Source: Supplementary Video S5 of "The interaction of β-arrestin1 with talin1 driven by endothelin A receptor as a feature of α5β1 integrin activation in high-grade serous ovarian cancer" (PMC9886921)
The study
The authors place ovarian cancer cell spheroids on a monolayer of human primary mesothelial cells grown on fibronectin, and test how endothelin-1 (ET-1), the endothelin A receptor and α5β1 integrin affect the interaction between the two.

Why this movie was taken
It is one of a series comparing untreated, ET-1 and inhibitor conditions. Here the treatment is ATN161, a small peptide antagonist of α5β1 integrin (used at 1 µM), without added ET-1. A transmitted-light image is overlaid with magenta, probably the far-red dye (CellTracker Deep Red) used to pre-label the mesothelial cells; the colour is not stated for this file. The spheroid line is not stated either (SKOV3 or OVCA433 likely; the paper also uses patient-derived OV.GEM#20 cells). Single panel. The methods give imaging for 24 h at 30 min intervals, but this file has 25 frames and no clock, so its frame interval is uncertain. No scale bar.

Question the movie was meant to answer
With ATN161 alone, do the spheroid and the mesothelial layer beneath and around it change over time, and if so how?

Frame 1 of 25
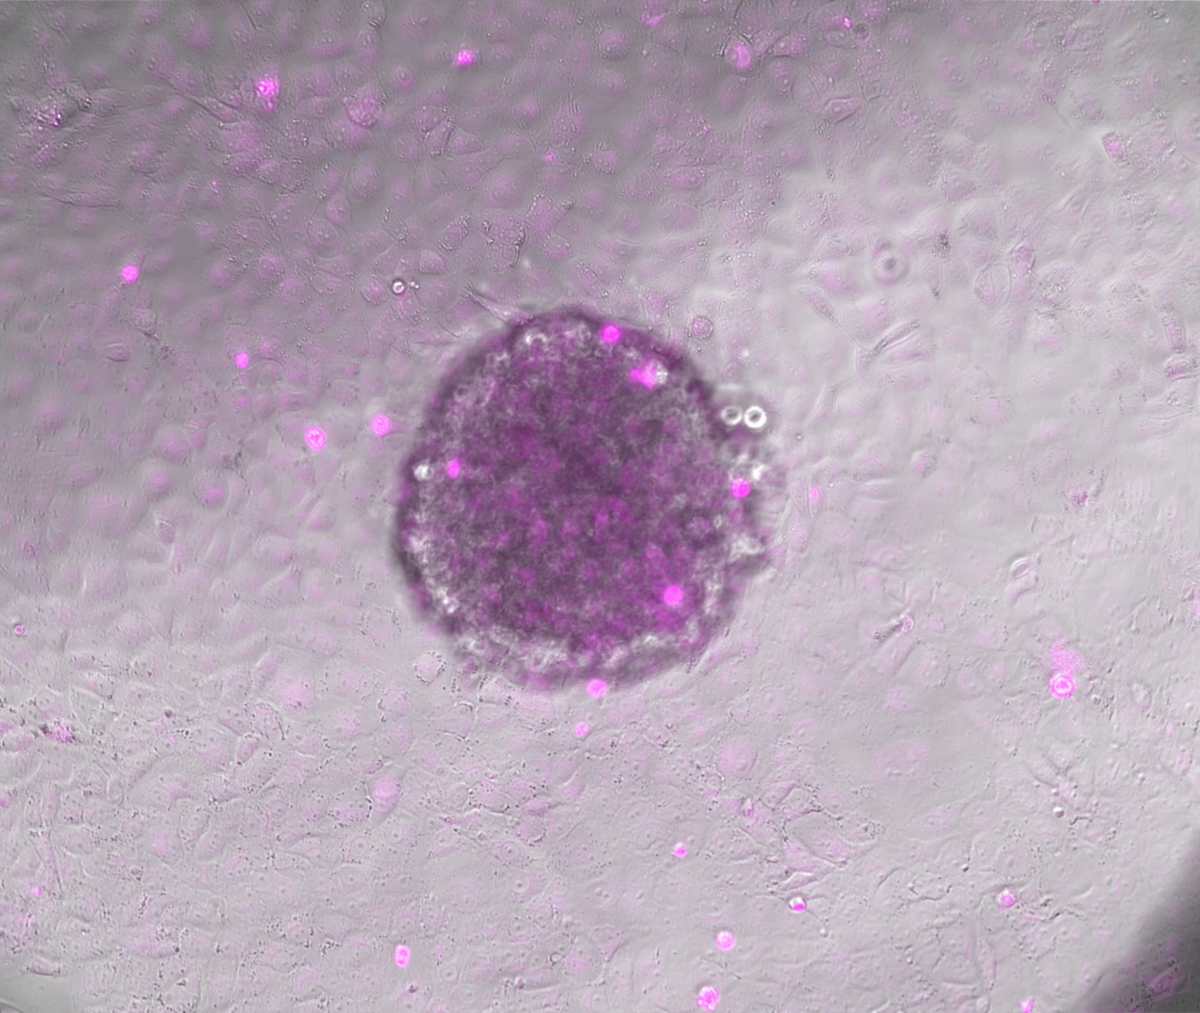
Ovarian cancer spreads largely as floating cell clusters that settle on the peritoneum, whose surface is a single sheet of mesothelial cells. Here a spheroid of cancer cells rests on such a sheet, grown on fibronectin. In other work, spheroids use α5β1 integrin to grip fibronectin and actomyosin to pull on it, which drags mesothelial cells aside and opens a path to the matrix. ATN161 should weaken that grip, so this movie asks whether the spheroid can still attach, spread and clear cells without added ET-1.

At the start the spheroid is compact and nearly round, dense enough to block much of the light, so its cells still hold to each other more than to the layer below. A few round, refractile cells sit loosely at one side, perhaps shed or poorly incorporated. The mesothelial sheet looks continuous up to the spheroid's edge, with flattened cells and no cleared zone. It very probably continues underneath too: the dye inside the spheroid's outline resolves into separate cell-sized shapes like those of the sheet outside, with no clear gap among them. That makes the dye a usable, if blurred, view of the layer below, because in such assays clearance is read as a dye-free area beneath the spheroid (PMC10804625). Dye transfer or autofluorescence from the cancer cells may add a haze. Outside, the dye is faint across the sheet and concentrated in scattered rounded cells, probably dying or loosely attached.

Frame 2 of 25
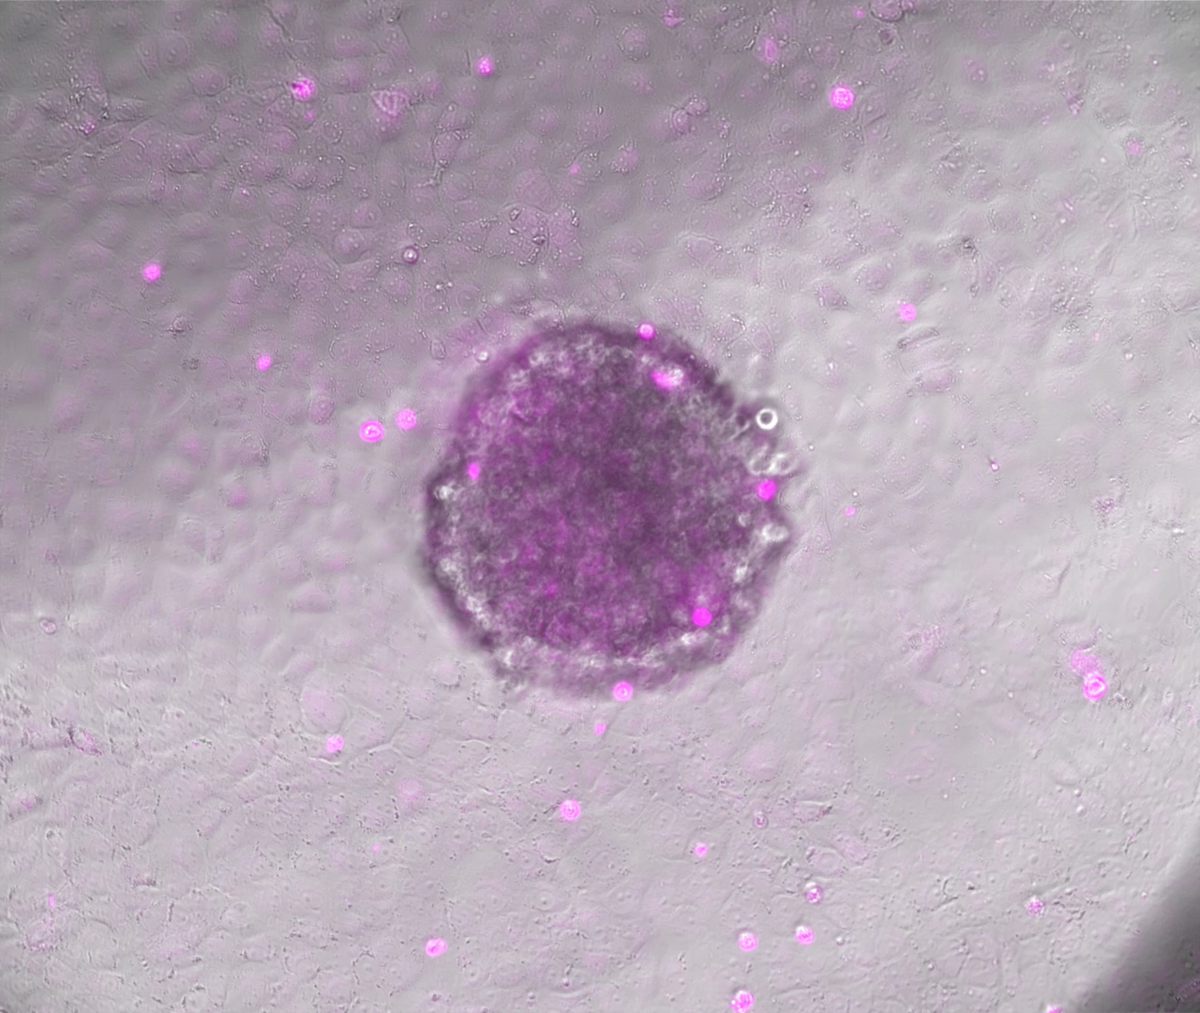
The spheroid stays compact and has not yet begun to flatten or spread onto the mesothelium. Its diameter is almost unchanged, and its apparent sideways movement is shared by the cells around it, so it is drift of the field rather than migration. Its cells probably still hold together through cadherin contacts. With only one interval, this cannot be credited to ATN161, because untreated spheroids may also need time to engage fibronectin.

The margin does change locally. Along the upper-left edge, a spindle-shaped process reaching the spheroid is no longer distinct, and a soft, dye-bearing fringe lies there instead. This may be a mesothelial cell pulling back or being drawn against the spheroid, though a focus change could contribute. The sheet elsewhere remains continuous, with no cleared zone.

Several bright, rounded cells appear on the sheet, and one beside the spheroid shifts closer to its neighbour. Loose cells settling or rolling would explain this most simply; mesothelial rounding before division or death is also possible.

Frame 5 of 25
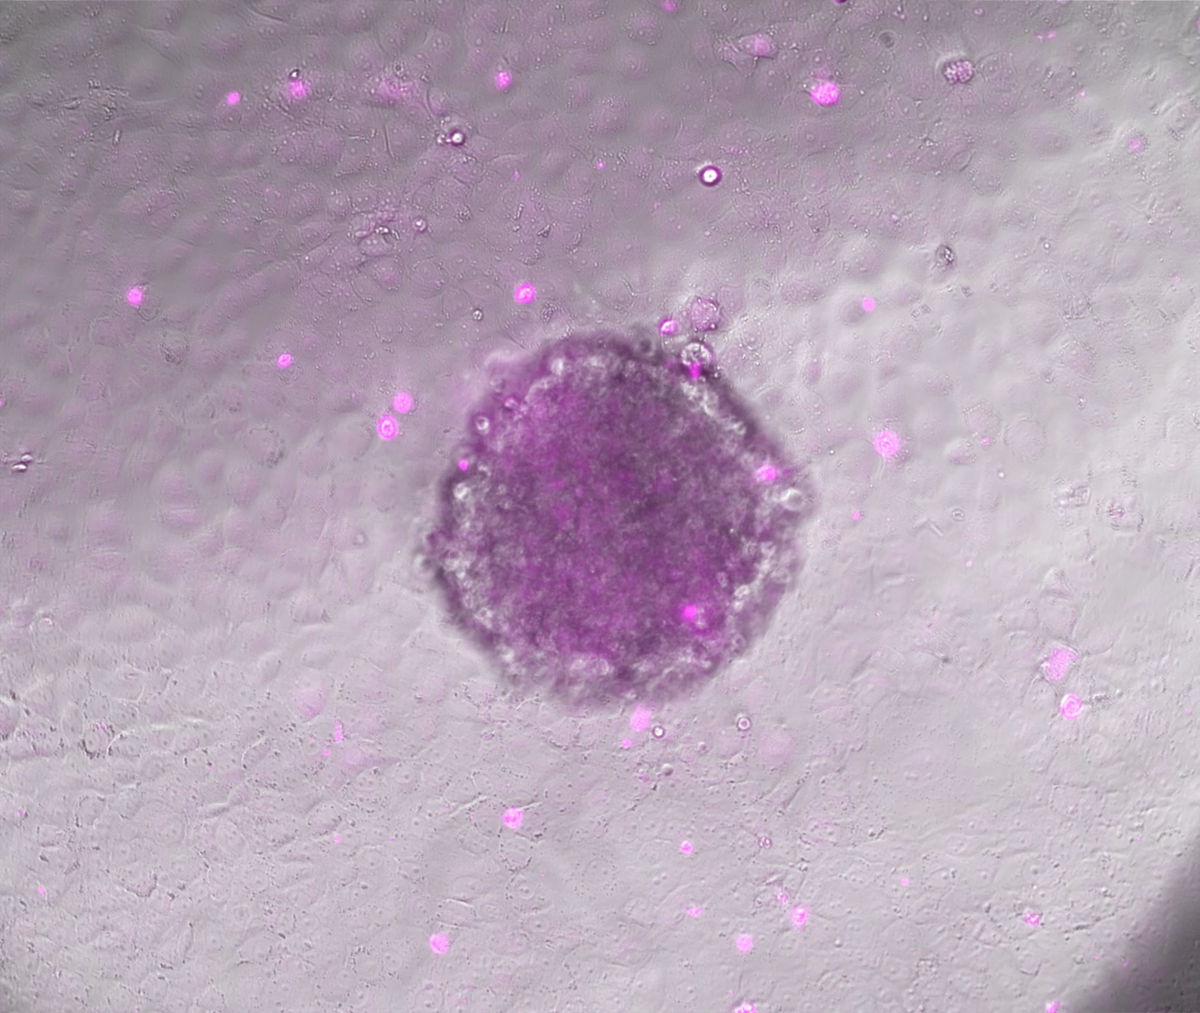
The spheroid still holds together as a compact body and has not begun to spread: its width stays almost constant, and the surrounding mesothelial sheet reaches its edge without a visible cleared zone. The dye beneath it also shows no gap. This fits weak traction on fibronectin under ATN161, but an early lag before spreading would look the same.

Its surface is more active than its bulk. The most refractile loose cell at the side leaves first, so it was probably only weakly held. Later, a granular, faintly dyed round cell and a vesicle-filled cell appear at the upper-right margin beside a small dyed cell, and the group persists. The granular texture suggests blebbing or dying cells, either shed by the spheroid or captured from the medium; their identity is unclear. On the sheet to the left of the spheroid, the paired dyed cells come into contact by frame 3, then pivot around each other and begin to part without flattening, which supports loose attachment.

The fringe at the upper-left edge has faded rather than grown, weakening the earlier idea that a mesothelial cell was being drawn in there.

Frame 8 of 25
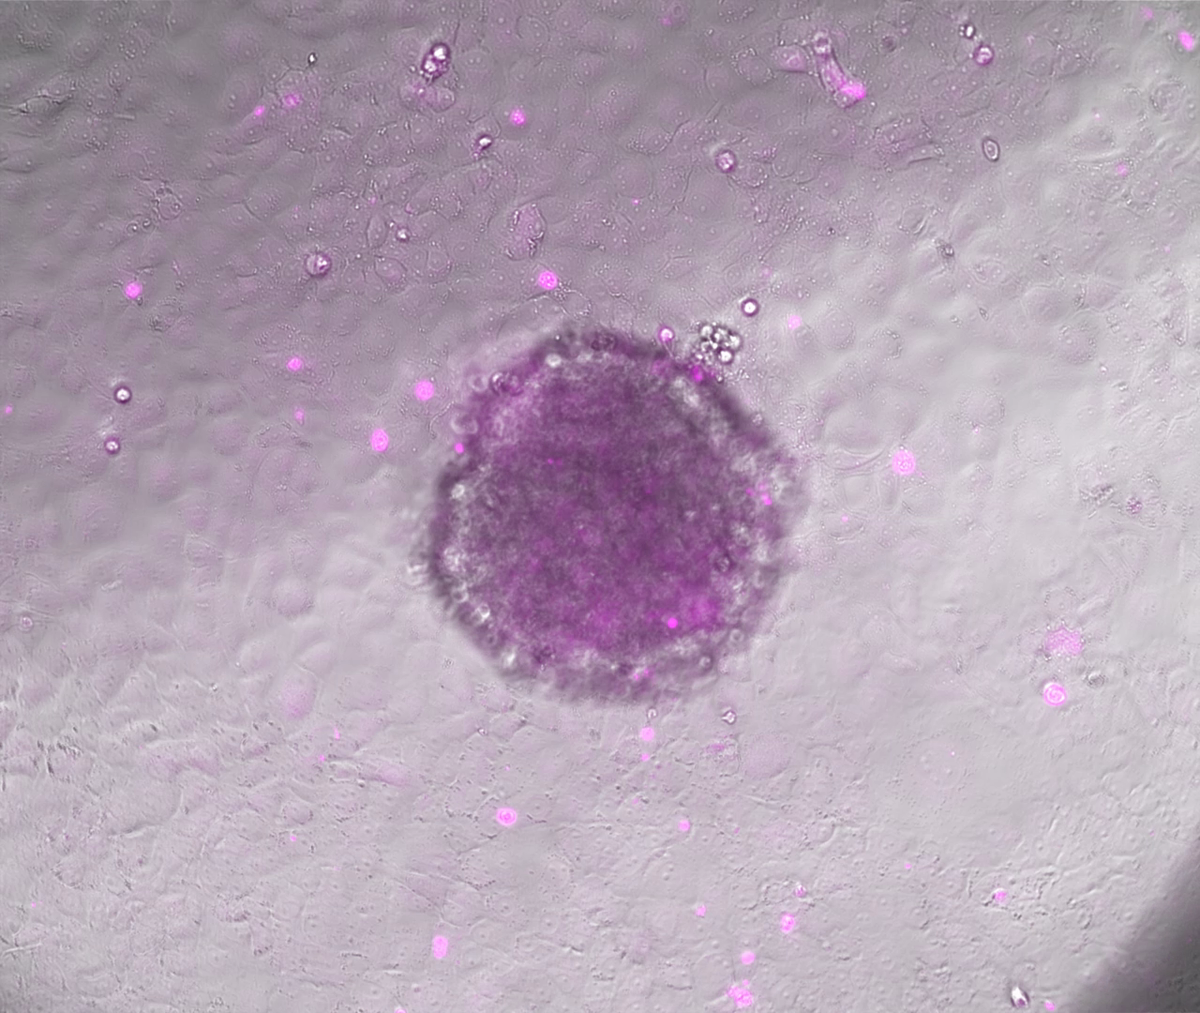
The spheroid remains cohesive and still does not spread. Its width changes little, and mesothelial outlines continue up to its visible edge without a cleared zone. This prolongs the apparent stall expected from weak α5β1 grip, but without the untreated movie it could still be a normal lag.

Turnover at the upper-right margin is faster. The granular cell is gone by frame 6 and the vesicle-filled one then becomes less distinct, while a small dyed cell stays. In the current frame a cluster of refractile beads appears there. It resembles a cell breaking into apoptotic blebs, though a drifting clump could have landed. The earlier group therefore did not persist intact.

Away from the spheroid, a compact dyed cell lengthens over successive frames into a strap with a long process, so at least one labelled, probably mesothelial, cell can still change shape under ATN161. The paired dyed cells also separate, one moving toward the spheroid, by crawling or passive displacement.

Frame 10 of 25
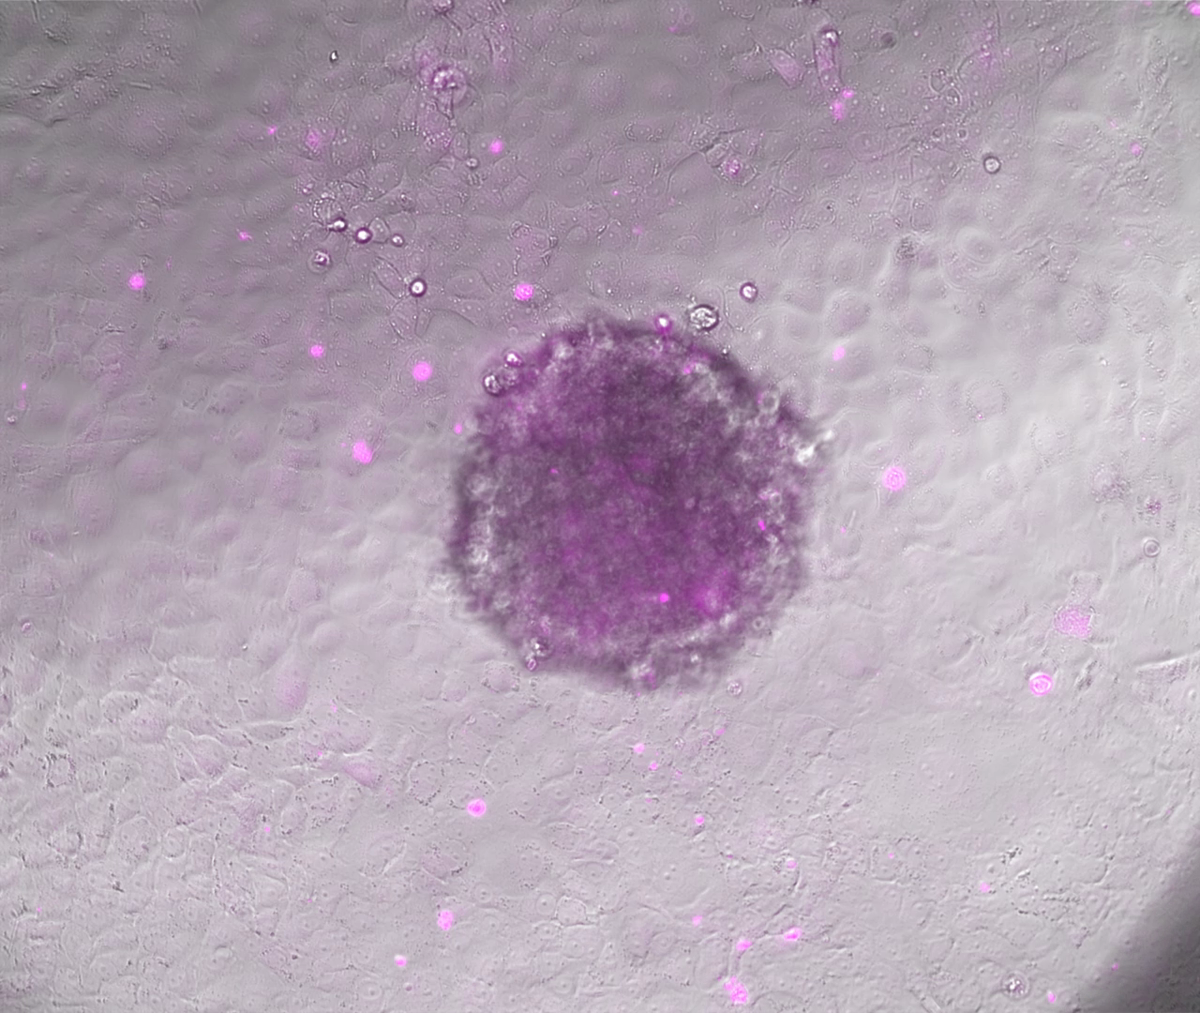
The spheroid still keeps its cells together and does not spread, but it now seems to shift as a unit over the mesothelium. It moves to the right by a small fraction of its diameter while outlines in the sheet stay nearly in place, so stage drift alone does not explain it. Sliding or slight rolling would fit weak anchorage under ATN161, although contraction beneath it could also pull it. No cleared zone opens behind it.

Individual cells at its margin are more active: a bright, jagged projection appears on the right, and small rounded cells stand out at the upper left. These could be protruding, blebbing or loosening cells.

By frame 9 a compact, vesicle-filled cell sits where the bead cluster was, and it persists. The blebs may have retracted or another cell arrived, so completed apoptotic break-up is less certain. The strap's dyed end has become a separate, irregular remnant, weakening my earlier reading of a single elongating cell.

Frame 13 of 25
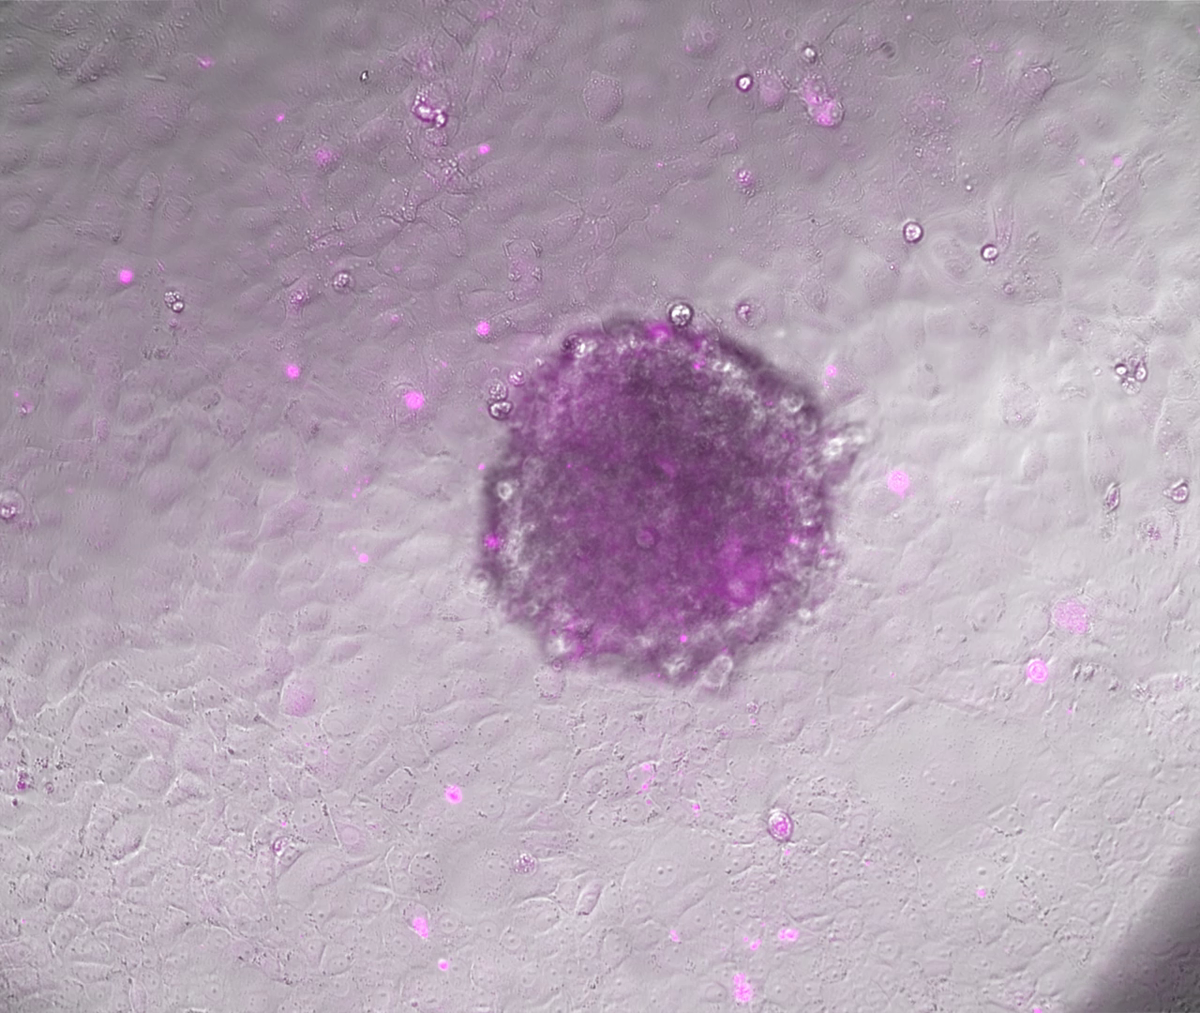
The spheroid keeps sliding over the mesothelium as one cohesive body, by a little under a tenth of its diameter, in small steps in the same direction. Most outlines in the sheet shift by only about a hundredth of that diameter, so this is now better supported as true displacement. The layer is not passive, however: dyed cells on the trailing side move downward past the spheroid by roughly a tenth of its diameter, while one on the leading side hardly moves. Its width hardly changes, so it is moving without spreading, and no obvious gap opens in the sheet it leaves behind.

The jagged cells on the leading side persist and end as a small fan of processes. They could be pulling through adhesions that escape ATN161, such as other integrins, though passive drift of a poorly anchored spheroid with loose cells at its edge, or carriage by cells moving beneath it, remains possible. The rounded cells at the upper left lag behind and now protrude beyond the margin, which suggests weak attachment to the spheroid.

At the upper margin, the small dyed cell loses its round outline and becomes a diffuse patch, perhaps flattening, merging with the spheroid surface or breaking down. One of the paired dyed cells on the sheet elongates, then only small remnants remain, favouring death or detachment over spreading.

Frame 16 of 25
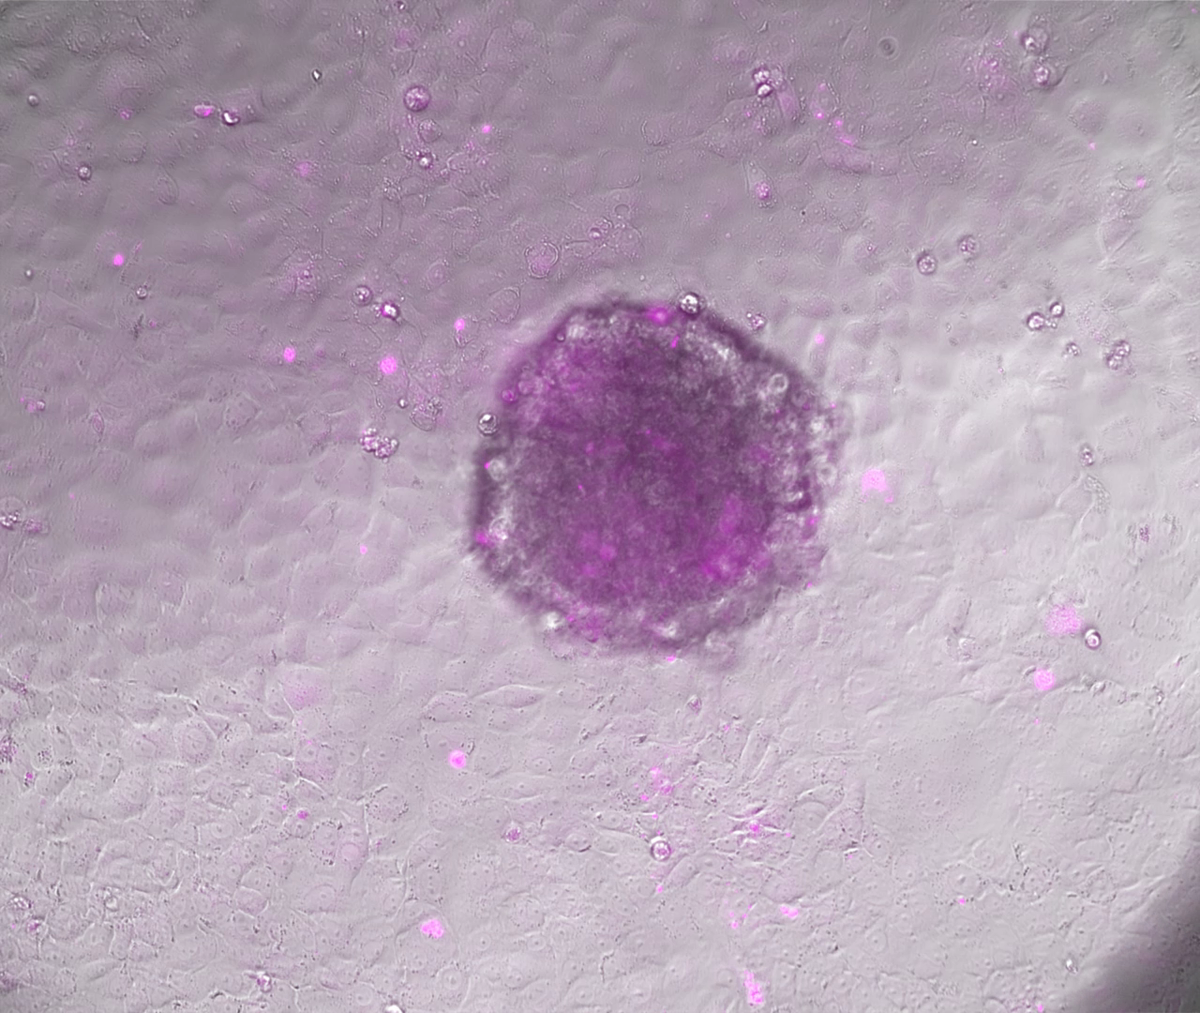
The spheroid stops its rightward slide and reverses: relative to the sheet it moves upward and back to the left, each by a few percent of its diameter, with no real change in width, still cohesive and unspread. Several dyed cells nearby also move, but by different amounts and directions: some on the left shift up with the spheroid, while one on the right moves toward it. This argues against stage drift alone and suggests that cell rearrangement in the layer could carry a weakly anchored spheroid. It weakens my earlier idea of leading cells steadily pulling it along.

The fan of processes on the right persists through frame 14, then shortens into a softer edge, so these protrusions did not secure lasting spreading. At the upper left, one of the two rounded cells apparently detaches by frame 15 while the other stays. A beaded cluster then appears nearby, perhaps that cell blebbing or a new arrival.

More rounded, refractile cells now sit across the sheet, some paired or beaded. Cell death or loosening is likely, though some pairs may be divisions. The sheet still shows no clear opening beside the spheroid.

